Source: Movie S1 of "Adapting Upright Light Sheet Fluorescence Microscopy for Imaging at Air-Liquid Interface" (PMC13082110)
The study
The authors build a device that holds a pocket of air inside a bath of medium, so that samples needing an air-liquid interface can be filmed live on an upright lattice light sheet microscope. They try it on three kinds of sample: mouse embryonic salivary glands, human epidermal equivalent cultures and adult fly brains.

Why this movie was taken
It is the first demonstration on the salivary gland. A submandibular gland from an E13 H2B-EGFP transgenic mouse embryo was held between two gas-permeable membranes, with medium above and air below, at 37°C and 5% CO2. H2B-EGFP labels the nuclei of cells, shown here in blue-white. The single panel is a 3D volume rendering, in an outlined box, of part of the branching epithelium. Volumes were taken every 60 s (300 time points); the printed clock runs from 0:00:00 to 5:00:00 (h:mm:ss). Scale bar 20 µm. Images were deconvolved, with adaptive optics correction.

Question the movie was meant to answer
How do the cells of the explant behave over hours in this device, and what does that say about the condition of the tissue?

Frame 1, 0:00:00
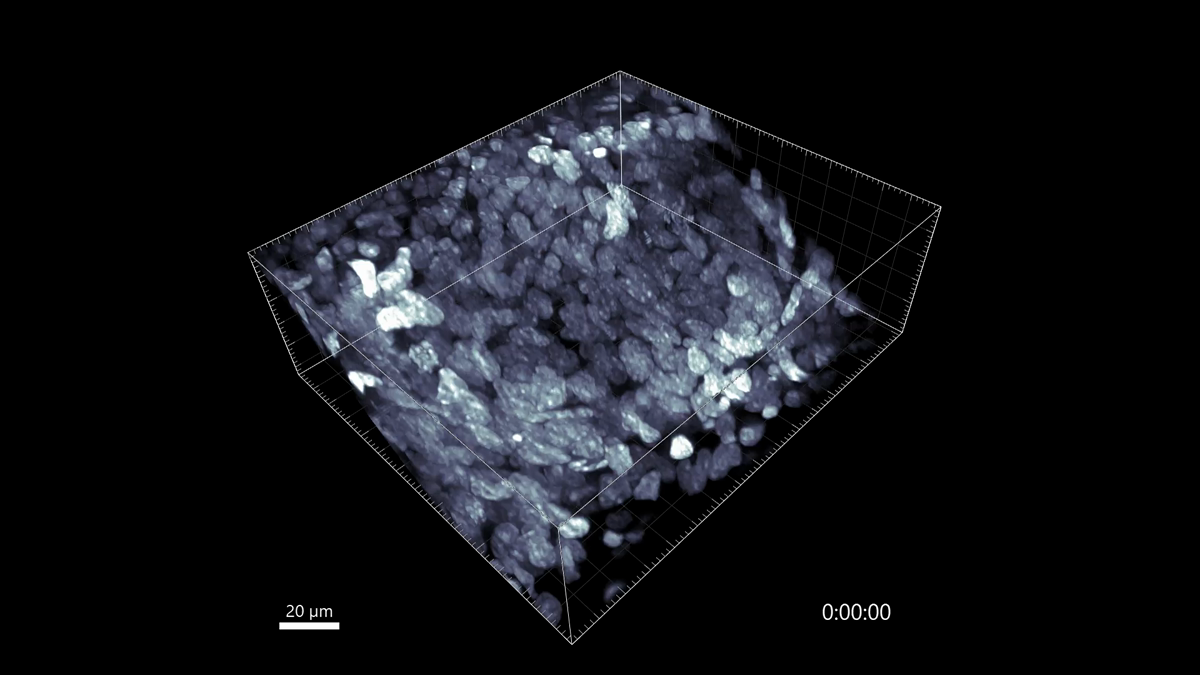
The E13 submandibular gland is an epithelial tree growing into loose mesenchyme. In such glands, outer bud cells grip a basement membrane while inner cells shuffle and divide, and clefts split the buds as mesenchymal growth factors and matrix remodelling drive expansion. Explants conventionally grow on a filter at an air-liquid interface, where oxygen reaches the tissue easily. The air pocket recreates that, and the test is whether cells keep moving, dividing and surviving. H2B-EGFP marks chromatin, so it can report nuclear movement, mitotic condensation and the fragmentation of dying nuclei, but not cell borders or basement membrane.

At the start the tissue is dense and mostly looks intact: most nuclei are smooth ovals in interphase, dotted with bright foci that are probably the clustered heterochromatin typical of mouse cells. Packed rounded nuclei fill the middle, while elongated nuclei lie in curved layers nearer the margins, probably flattened cells wrapping a bud, though no lineage marker confirms this. Looser nuclei and gaps lie along the near edge. A few very bright, compact nuclei and small round bodies could be condensed mitotic chromatin, dying cells or simply high reporter expression; the smallest, smooth ones most suggest apoptotic debris. One frame cannot separate these.

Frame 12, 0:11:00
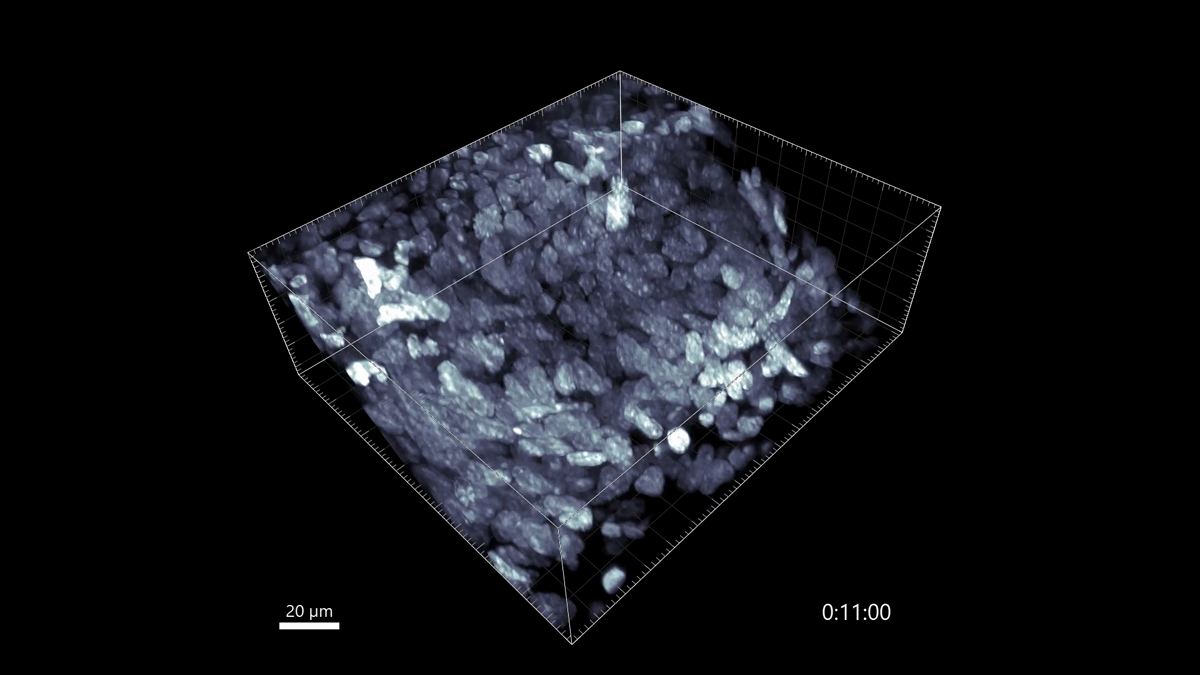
The gland's cells are already moving, but over these 11 minutes they mostly jostle rather than rearrange: the packed core and the curved outer layers keep their arrangement, while nuclei along the loose near edge shift and deform. There, an elongated nucleus narrows and bends within a few minutes, then becomes plumper again. This is probably a motile cell whose actomyosin cortex squeezes its nucleus as it pushes between neighbours, although rotation could contribute.

In the far packed region one cell seems to be entering mitosis: a nucleus that blends in with its neighbours at 0:04 is coarsely clumped by 0:07 and looks like a knot of thick strands by 0:10, as chromosomes do when they condense. No chromosome sets separate yet.

The very bright nucleus near the gap rounds from an angular outline to an oval but stays single, with mottled chromatin now visible. That favours high reporter expression over a collapsed, dying nucleus. I see no progressive fragmentation.

The small bright body at the far side persists to 9 minutes and is gone by 11, but several neighbouring nuclei also change appearance then, so a shift of tissue through the imaged depth is likelier than clearance of debris.

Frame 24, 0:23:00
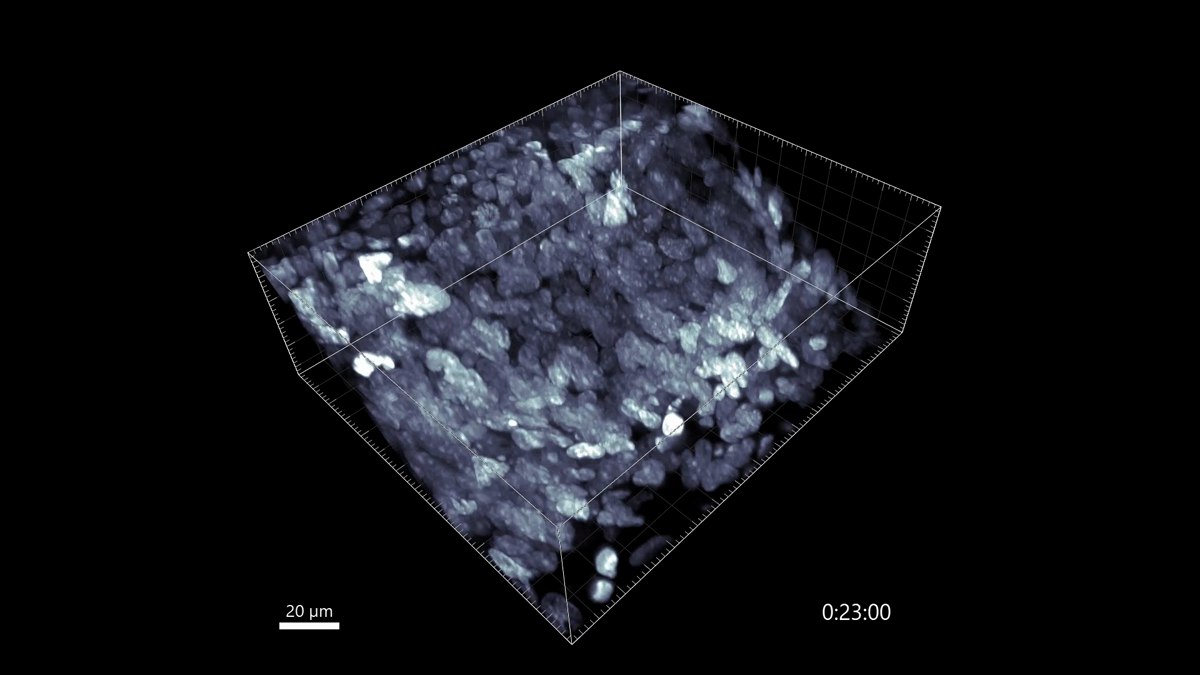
The gland keeps its overall architecture while cells at the loose margin keep moving and one cell in the far packed region passes through mitosis. Its condensed strands open into a ragged ring around a dark centre by 0:13, tilt and reopen at 0:16–0:19, and form a rosette of radiating clumps at 0:23. Chromosomes ringed around a spindle and seen at changing angles fit this well, so it is probably in prometaphase or metaphase; I see no anaphase yet.

At the near corner, a second bright nucleus joins the first. This is probably not division: it enters from the volume's boundary from about 17 minutes, while the first stays whole and similar in size, and a dim elongated nucleus also appears nearby. Cell migration or drift of the tissue could bring them in.

The compact, very bright round nucleus in the gap shifts inward, with small bodies visible beside it from about 17 minutes. These could be apoptotic fragments, but the main body persists, so death is unproven. Elsewhere an elongated nucleus acquires a hooked end, probably from squeezing, although an overlapping neighbour could mimic this.

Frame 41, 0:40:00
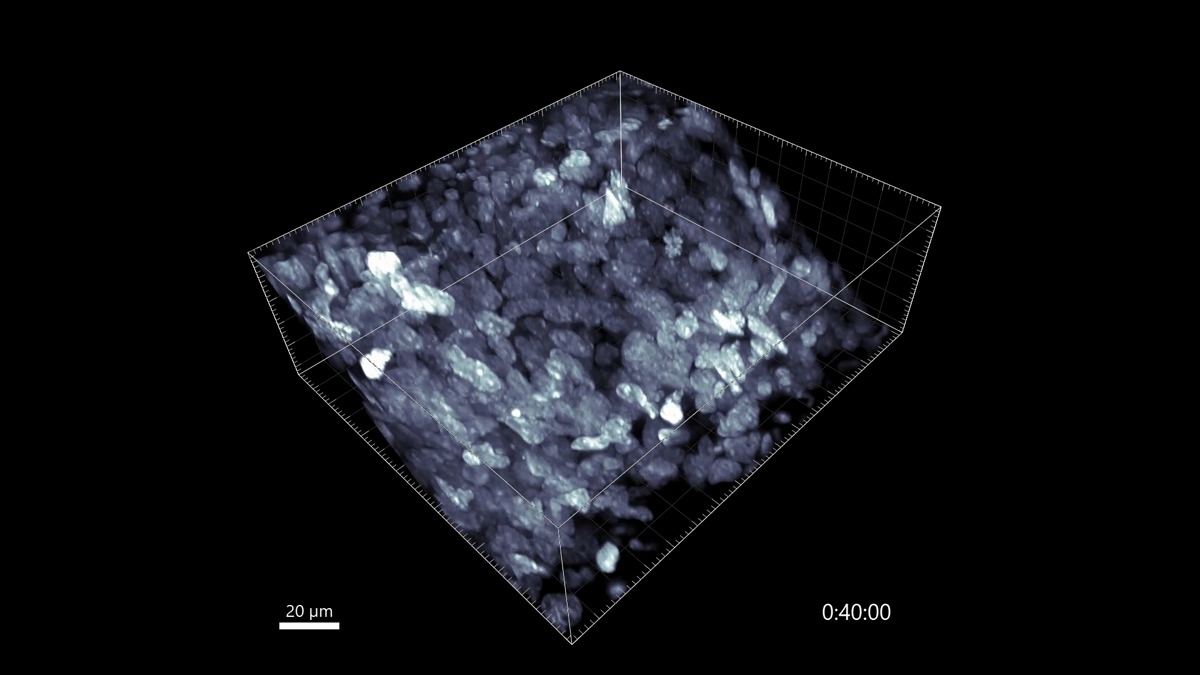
Two cells in the packed epithelium-like core are at different stages of mitosis. The first, a rosette at 0:23, tightens into a compact bright block by 0:26–0:28 and then softens into a smooth oval nucleus by about 0:35, as chromatin does when a cell leaves mitosis. Its sister is not visible and probably lies along the line of sight, so I infer this division rather than see it. The second begins deeper in: an oval nucleus becomes evenly striped with condensed threads at 0:26–0:28, breaks into separate clumps by 0:30, and forms a clear ring at 0:32–0:36. At 0:40 it is a narrow, knobbly rosette, probably the same ring of chromosomes tilted with its spindle. No chromosome sets have separated yet.

At the loose margin, cells travel independently. The second bright nucleus at the near corner dims and retreats toward the boundary while its companion stays, and the dim elongated nucleus passes close by and disappears, which further argues against a division there. Beside the gap, a nucleus forms a broad head and narrow waist by 26 minutes, then a thin tail by 40, as if squeezed between neighbours.

The very bright compact nucleus becomes less smooth, with a small projection, but does not break up. One supposed fragment beside it now resembles the end of another nucleus, weakening the case for apoptosis.

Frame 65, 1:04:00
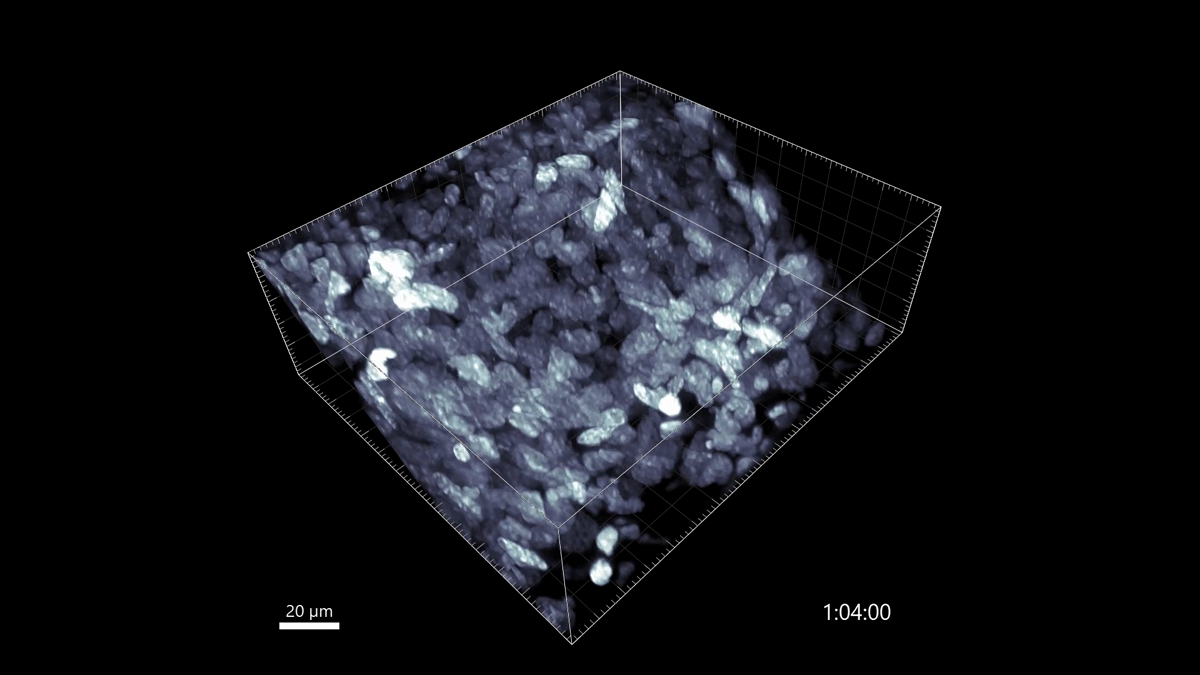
One cell in the deep core completes nuclear division, direct evidence that cells in the explant can still cycle. Its chromosomes appear as an edge-on bar at 0:43 and an open ring at 0:44, so the spindle is rotating, as spindles often do before they settle. The ring fills in by 0:48, splits into two groups at 0:52, and by 0:55–0:57 these are two parallel bars about 4–5 µm apart: anaphase, roughly 20 minutes after the chromosomes first formed a ring. By 1:04 two small, dim, rounded nuclei lie side by side in the same place as their chromatin loosens. H2B shows that the chromosomes separated but not whether the cell body pinched in two.

At the near corner, the second bright nucleus re-enters from the boundary between 44 and 56 minutes, while its companion becomes teardrop-shaped. Its return fits migration or tissue drift.

The compact bright nucleus beside the gap loses its projection and rounds smoothly without fragmenting. Its neighbour's thin tail shortens and thickens, probably as squeezing eases. At the side margin, a very bright nucleus folds into a crescent by about 48 minutes and stays that way. Bending around an obstacle is plausible, but early apoptotic chromatin collapse remains possible.

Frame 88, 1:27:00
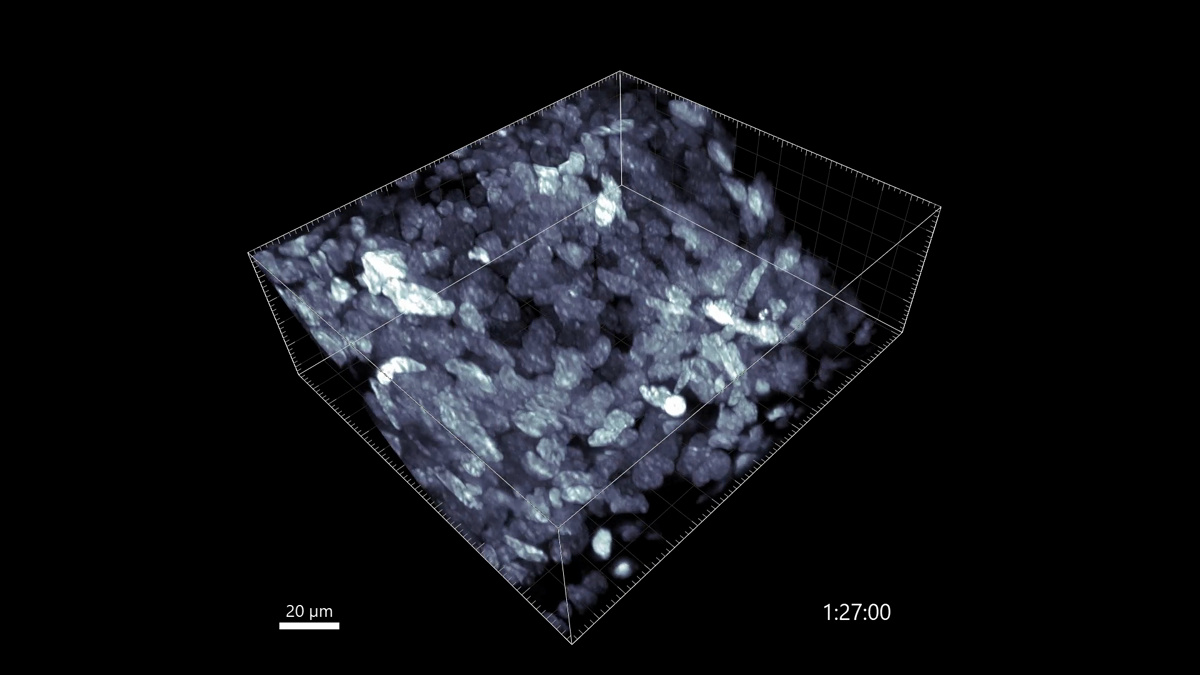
A third cell enters mitosis while the explant's margin cells keep moving and deforming. In the packed tissue nearer the front, a rounded nucleus comes into view by 1:10 and at 1:13–1:14 is made of separate short rods, which is what condensed chromosomes look like. They draw together into a compact, lobed mass by 1:16–1:19, which narrows and softens by 1:23–1:27. The condensation is clear, but no second set appears, so a division along the line of sight is a guess. The two daughter nuclei of the earlier deep division are still side by side at 1:13.

The crescent nucleus at the side margin now looks more like a migrating cell's than a dying one. It draws out an inward-pointing tip by 1:12, which shortens around 1:23 and lengthens again by 1:27, while the nucleus stays whole. Such back-and-forth shaping suggests the cell is squeezing around an obstacle, weakening the earlier suggestion of apoptotic collapse.

Rounded nuclei in the far core become more distinct, probably because cells above them moved or the tissue shifted in depth. Among them, a small, bright, irregular body appears from about 1:19; it could be condensed or dying chromatin, or part of a nucleus coming into view. The compact bright nucleus beside the gap stays round and intact. At the near corner, the boundary-side nucleus shrinks and blurs from about 1:12, probably leaving the volume again.

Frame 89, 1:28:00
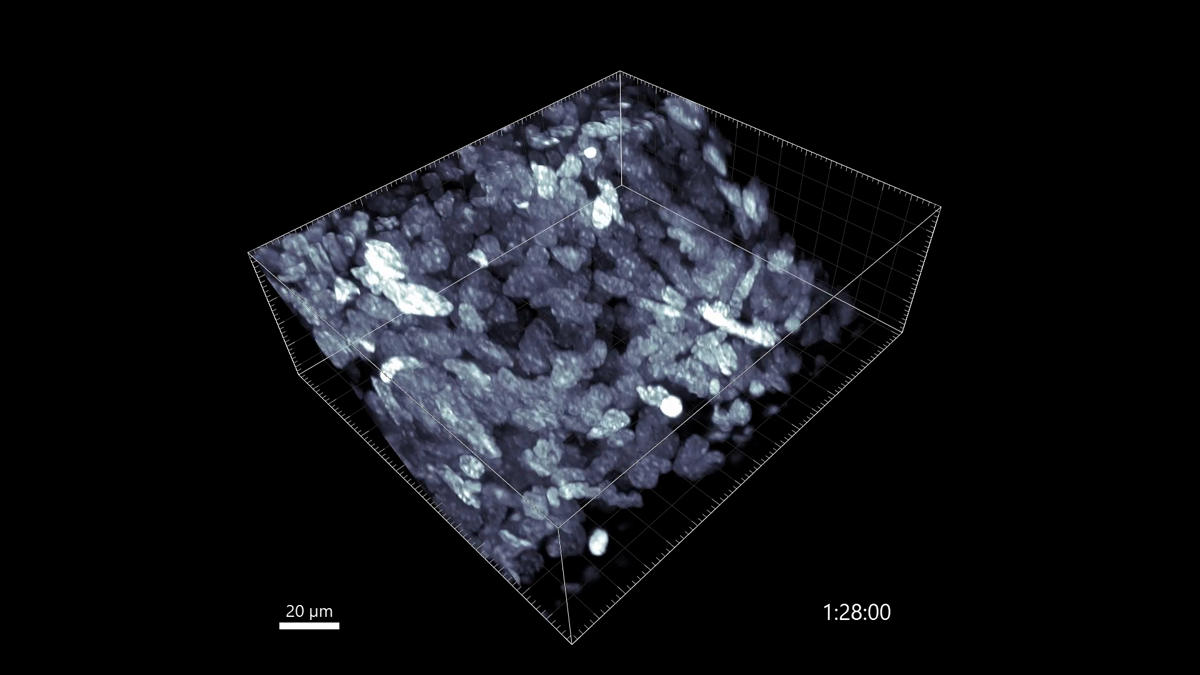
The tissue as a whole, rather than its individual cells, appears to have shifted relative to the imaged volume within this one minute. Nuclei vanish together along the near and side margins, while others appear at the far corner, yet the landmark bright nuclei barely move sideways. Migration, division or death could not plausibly replace so many nuclei in 60 s. A depth step from settling, membrane movement or refocusing is likelier, though the frames cannot say which.

The boundary-side nucleus at the near corner disappears in this shift, so its loss is not evidence of death. Likewise, the compact bright body now at the far corner and the rounded, clumpy nucleus near the side margin were probably exposed rather than newly condensed.

The surviving landmarks show no sudden damage: the round nucleus beside the gap remains whole, and the small irregular body in the far core persists. The crescent's inward tip looks shorter, but the shift makes real reshaping uncertain. The knobbly nucleus nearer the front still shows no chromosome separation.

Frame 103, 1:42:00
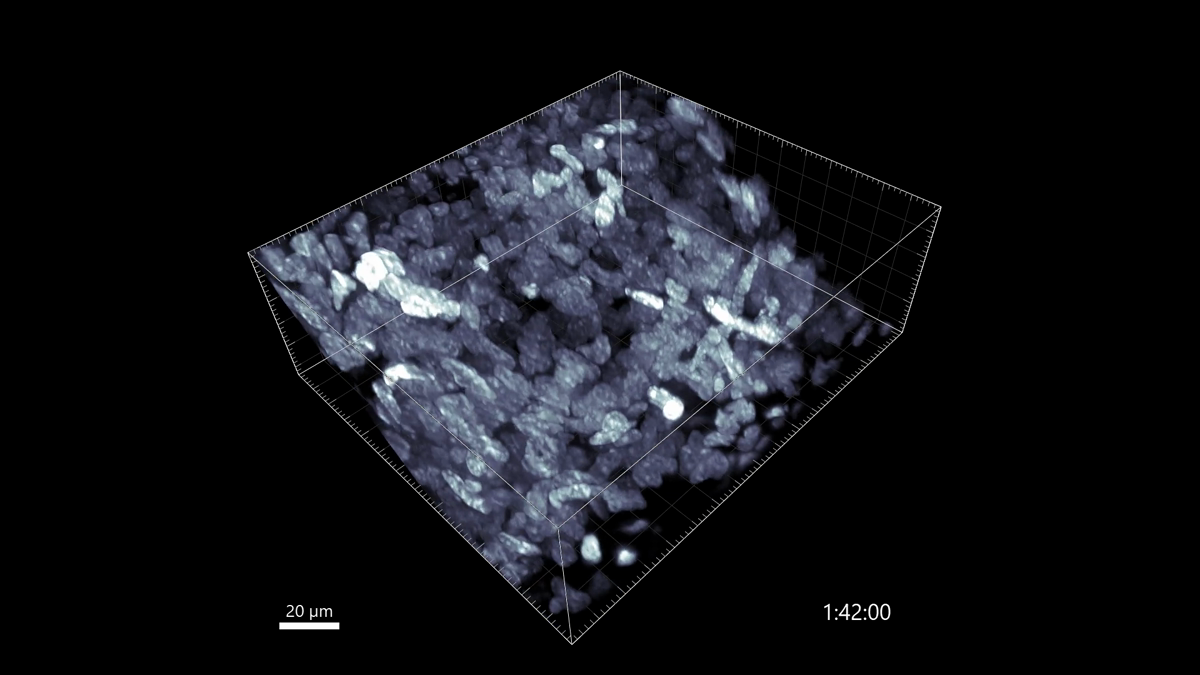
The gland's margin cells keep squeezing and travelling, while nuclei gradually repopulate the loose near edge. Dim nuclei emerge there over several minutes, so migration or slow settling back into the imaged depth could explain them, unlike the abrupt shift at 1:28. A second bright body near the corner brightens gradually from about 1:35 beside an intact companion of similar size, which argues against division or fragmentation.

Near the gap, one nucleus draws out into a long thin arm within a forked shape, probably a cell threading between neighbours, although overlapping nuclei could form the fork.

The compact round nucleus stays whole while its neighbour shortens, then lengthens again.

The nucleus nearer the front that showed separate chromosome rods at 1:13 is now broader and paler, with soft holes and a dark centre instead of rods. Nuclei often pass through such a ring-like shape as they reform after anaphase, so this cell is probably leaving mitosis with its sister hidden beneath it; a delayed or failed division remains possible because I never see two sets. In the bright cluster at the side, one nucleus appears rounded and ring-like by 1:40–1:42; it may be entering mitosis or simply turning end-on.

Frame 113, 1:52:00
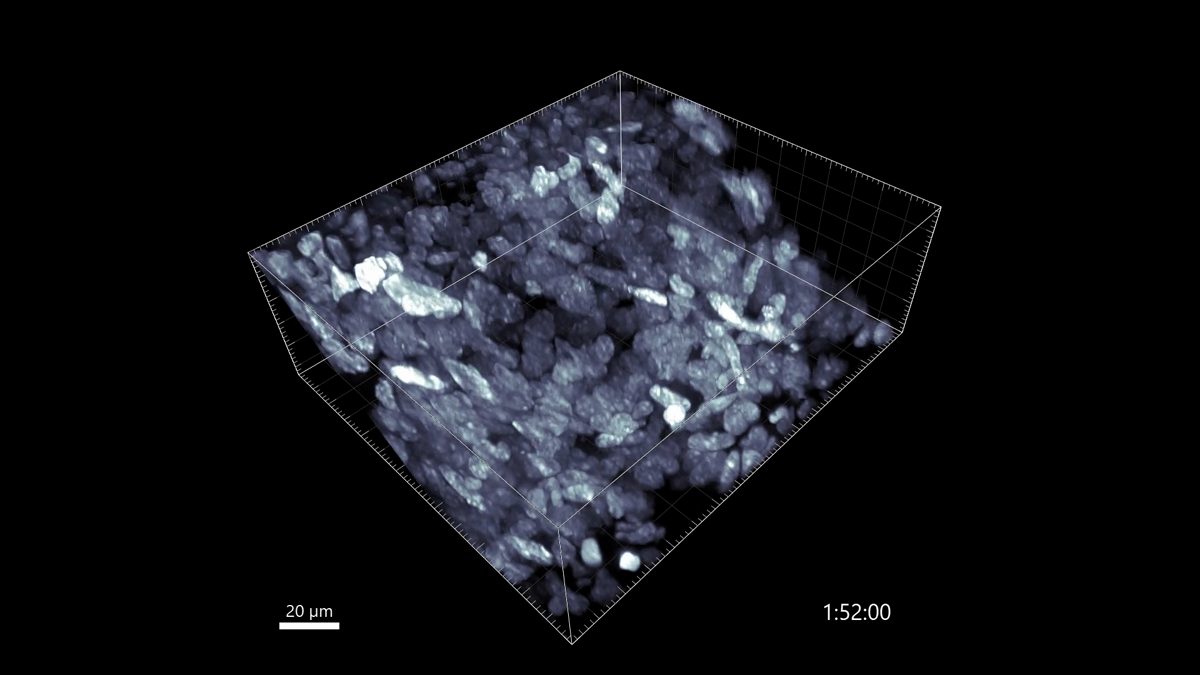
The explant's loose margin now seems to contain a much faster cell than its neighbours. A slender nucleus appears at the near edge at 1:49, a bright nucleus overlaps the rounded one just inward at 1:50, and an elongated nucleus spans the gap beside the compact bright nucleus by 1:52. If these are one cell, it covered roughly 20 µm in three minutes, while the nuclei around it barely moved. That speed and shape-changing would suit an amoeboid immune cell better than epithelium or fibroblasts, but there is no lineage marker, and separate nuclei entering the volume could mimic one track.

The crescent nucleus at the side margin straightens into a smooth, whole spindle, which argues strongly that its bend was reversible squeezing, not apoptotic collapse. The ring-like nucleus in the side cluster becomes irregular without forming a plate or separating, so mitosis there remains unsupported. At the near corner, the second bright nucleus enlarges while its companion stays intact, consistent with more of it entering the volume.

